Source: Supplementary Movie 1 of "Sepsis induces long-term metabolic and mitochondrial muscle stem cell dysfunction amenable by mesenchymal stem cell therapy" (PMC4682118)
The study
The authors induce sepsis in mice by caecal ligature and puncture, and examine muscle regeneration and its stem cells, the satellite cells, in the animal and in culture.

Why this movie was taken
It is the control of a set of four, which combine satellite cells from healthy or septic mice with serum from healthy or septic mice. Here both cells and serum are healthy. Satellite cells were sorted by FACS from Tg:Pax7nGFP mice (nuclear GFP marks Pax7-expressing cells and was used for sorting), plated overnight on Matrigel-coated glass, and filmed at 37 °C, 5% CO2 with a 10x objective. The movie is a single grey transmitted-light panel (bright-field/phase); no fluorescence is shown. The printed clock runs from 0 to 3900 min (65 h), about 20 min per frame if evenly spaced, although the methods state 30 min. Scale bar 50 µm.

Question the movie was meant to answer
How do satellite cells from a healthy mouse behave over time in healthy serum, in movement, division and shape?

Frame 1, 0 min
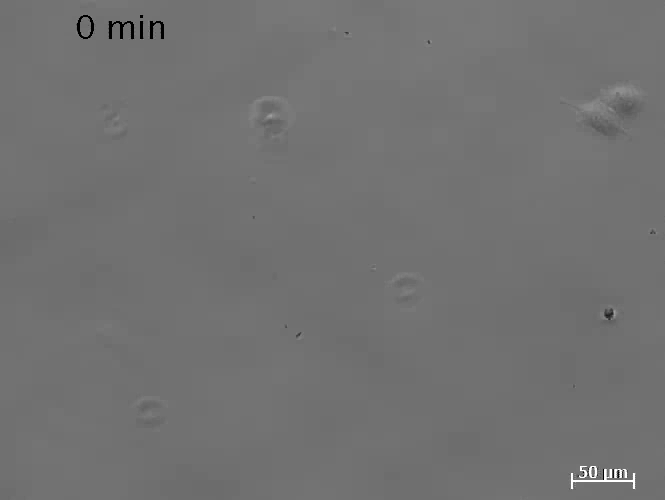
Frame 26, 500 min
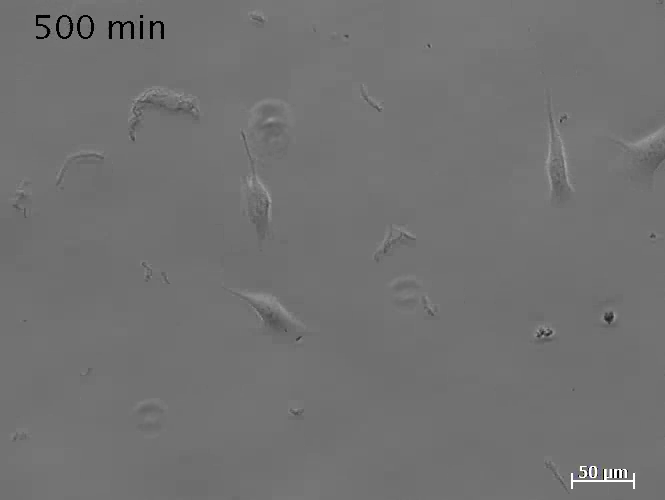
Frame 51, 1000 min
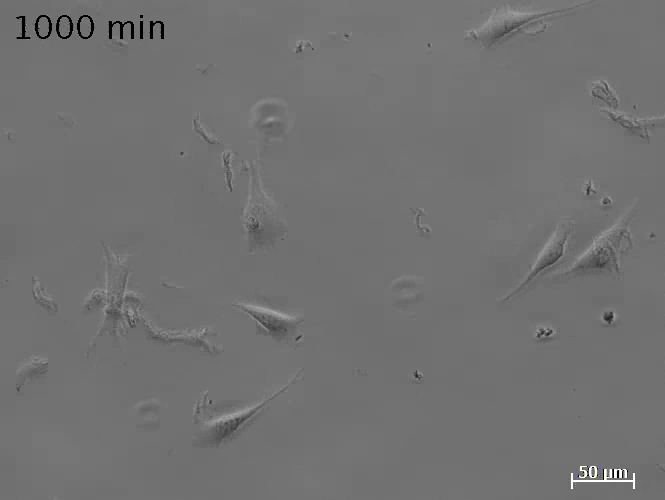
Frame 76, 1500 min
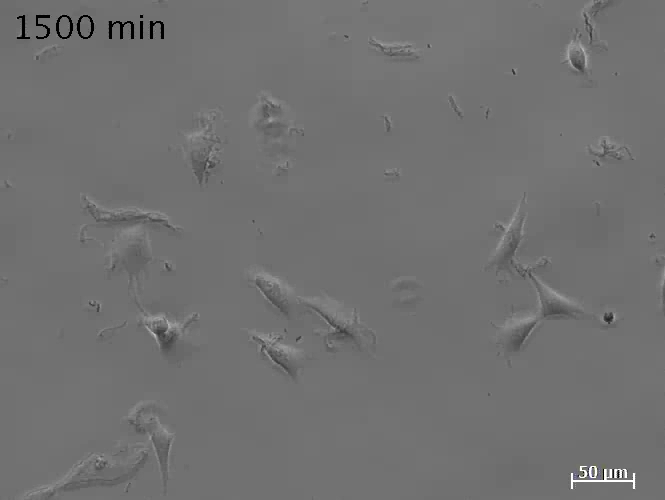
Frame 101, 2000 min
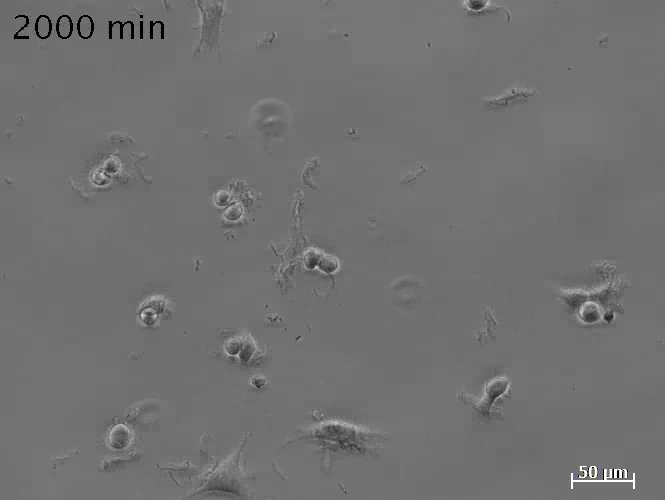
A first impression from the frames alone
Two separately arriving pairs already share a division phase, so the synchrony probably predates the movie. Seen: one pair is in contact at 0 min. A second pair, two half-spread cells with a flat shared face, is on the glass by 100 min. Their descendants divide together at 680-840 min and again at about 1340-1460 min. Inference: counting back one 11-12 h cycle from 680-840 min puts both pairs' birth close to when they are seen as pairs, so both may be newly born sisters. Kinship can explain synchrony within a pair, but not between two pairs that arrived separately. That favours a common clock set by isolation, sorting or plating, unless both pairs came from one local clone. The second pair may even have been born loose or detached during mitosis and resettled, which would be a way to disperse.

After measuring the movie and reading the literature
Two founder cell pairs divide within two hours
In one field, three of four founder muscle stem cells, from two pairs that arrived separately, divided within two hours of each other and their offspring followed suit half a day later, but two pairs are too few to tell chance from a shared origin or a shared start.

The question is whether two founder pairs of healthy satellite cells, arriving separately, already shared a division phase, and whether that points to a clock set before filming. The tests that would decide it (frames before 0 min, lineage marks, further healthy fields) cannot be run on this material.

The arrivals are real. Pair A is in contact at 0 min and already spread. Pair B is absent at 80 min and present at 100 as two half-spread cells with a straight common face, too far from an edge to have crawled in. It then separates, migrates and divides, so it is no image artefact.

The timing is partly as described. Three of four founder divisions are recorded: A1 at 720 min, the B cells at 800 and 840. A2 leaves the frame at about 600-640 and is untimed. Pair A's phase therefore rests on one cell, 100 min ahead of B's mean, while B's two cells differ by 40. In the second round 7 of 8 expected divisions are visible, 6 clearly: right-hand cells at 1380, 1400 and 1460, B cells at about 1420-1460. Later waves widen.

Is this more than chance? For two clones of random phase on a 600-700 min cycle, a gap within 100 min arises in about 30% of cases. The second-round agreement is tighter, about 6-7% by chance, but inherits the first round's phase. Two clones in one field cannot establish a shared clock.

Counting back does not show newborn sisters. A1 needs a cycle of at least 720 min; of its own daughters, one took 740 and one 680. B newborn at 100 needs 700-740 min, against 580-660 for its daughters. The flat face suggests sisters but does not prove it: on fibres, unrelated satellite cells also form doublets, and first divisions spread over 24-48 h. The source's clone counts stay flat to 36 h, leaving little room for an early division unless cell loss masks it.

The companion movies do not settle it. First recorded divisions come at about 1900 and 140 min in two and are absent in the third; conditions differ, and labels conflict between figure and files. The 140-min division is about one cycle earlier than here, so it does not exclude a clock. In Movie 2 two apparently separate lineages divide in the same frame while a sister stays undivided, so such coincidences occur.

The paper pictures a later wave (Fig. 2h) without remark in the passages found. My reading: within-pair similarity is ordinary, between-pair agreement is unproven, and resettling of a loose mitotic doublet is possible but was not seen.

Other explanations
1. Common clock from isolation, sorting or plating (about 15%). For: all cells handled together; two rounds match; FACS start. Against: n = 2 clones; published asynchrony, though on fibres; companion wells at 1900 min and none. Not excluded.
2. Both pairs from one local clone, B having come loose in or after mitosis and resettled (about 20%). For: B arrives as a doublet from the medium (1 of 1); A1's daughters appear to move roughly 70 µm in one interval (780-800; by eye, identities uncertain), suggesting weak adhesion. Against: no source in view; 0 detach-and-resettle events seen in the frames viewed; the doublet at 2780 had a rounded precursor in place at 2760. No systematic search of all 196 frames was made.
3. Field-wide trigger such as serum or temperature (about 5%). The gap between rounds equals one cycle and no common disturbance is seen; not tested.
4. Other, including artefact (about 5%): B persists, moves and divides, so the pair itself is real.
Separate question, whether at least one pair is unrelated cells (about 40%). For: PMC3157006 reports doublets of unrelated satellite cells; Fig. 2g counts are flat to 36 h, leaving little room for a division before an overnight-plated movie. Against: B's flat face and equal sizes look like sisters; 4 of 4 founders are in pairs; cell loss could mask early division in Fig. 2g.

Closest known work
Nearest: PMC3157006 (opened by passages): time-lapse of 244 mouse satellite cells on fibres; first and later divisions asynchronous, mean cycles 10 and 8 h, unrelated cells form doublets. Same: cell type, direct timing, similar cycles (here 10-12 h). Differs: fibres, not sorted cells on Matrigel; it finds the opposite of population-wide synchrony. Left as new: only that two pairs in one sorted-cell field agreed to about 100 min, which is not beyond chance.
PMC6299096 (opened by passages): colon-cancer lineages; division-time correlation 0.73 for sisters, 0.34 for cousins, so kinship alone explains within-clone similarity. Differs: cell type.
PMC9839750 (opened by passages): muscle stem cell lineage trees with time to first division; no between-clone synchrony in the passages found.
PMC3662676 (abstract only): human myoblasts made quiescent re-enter the cycle synchronously; a common start can align cells, but by induced quiescence, not sorting.

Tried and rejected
Back-projection to birth times: dates neither pair well. Second-round agreement as an independent test: rejected, inherited from the first. Comparison with other wells: not aligned, but conditions differ and labels conflict. Patch-based drift measure: usable to frame 40, then fails because cells cross the patch. Halo index: shows the waves here, but cannot count single divisions and is dominated by debris or dead cells in movies 3-4. A last script (box statistics, scale-bar length, simulated uniform null) was refused by the call limit; 0.13 is plain arithmetic and the 70 µm displacement is by eye.

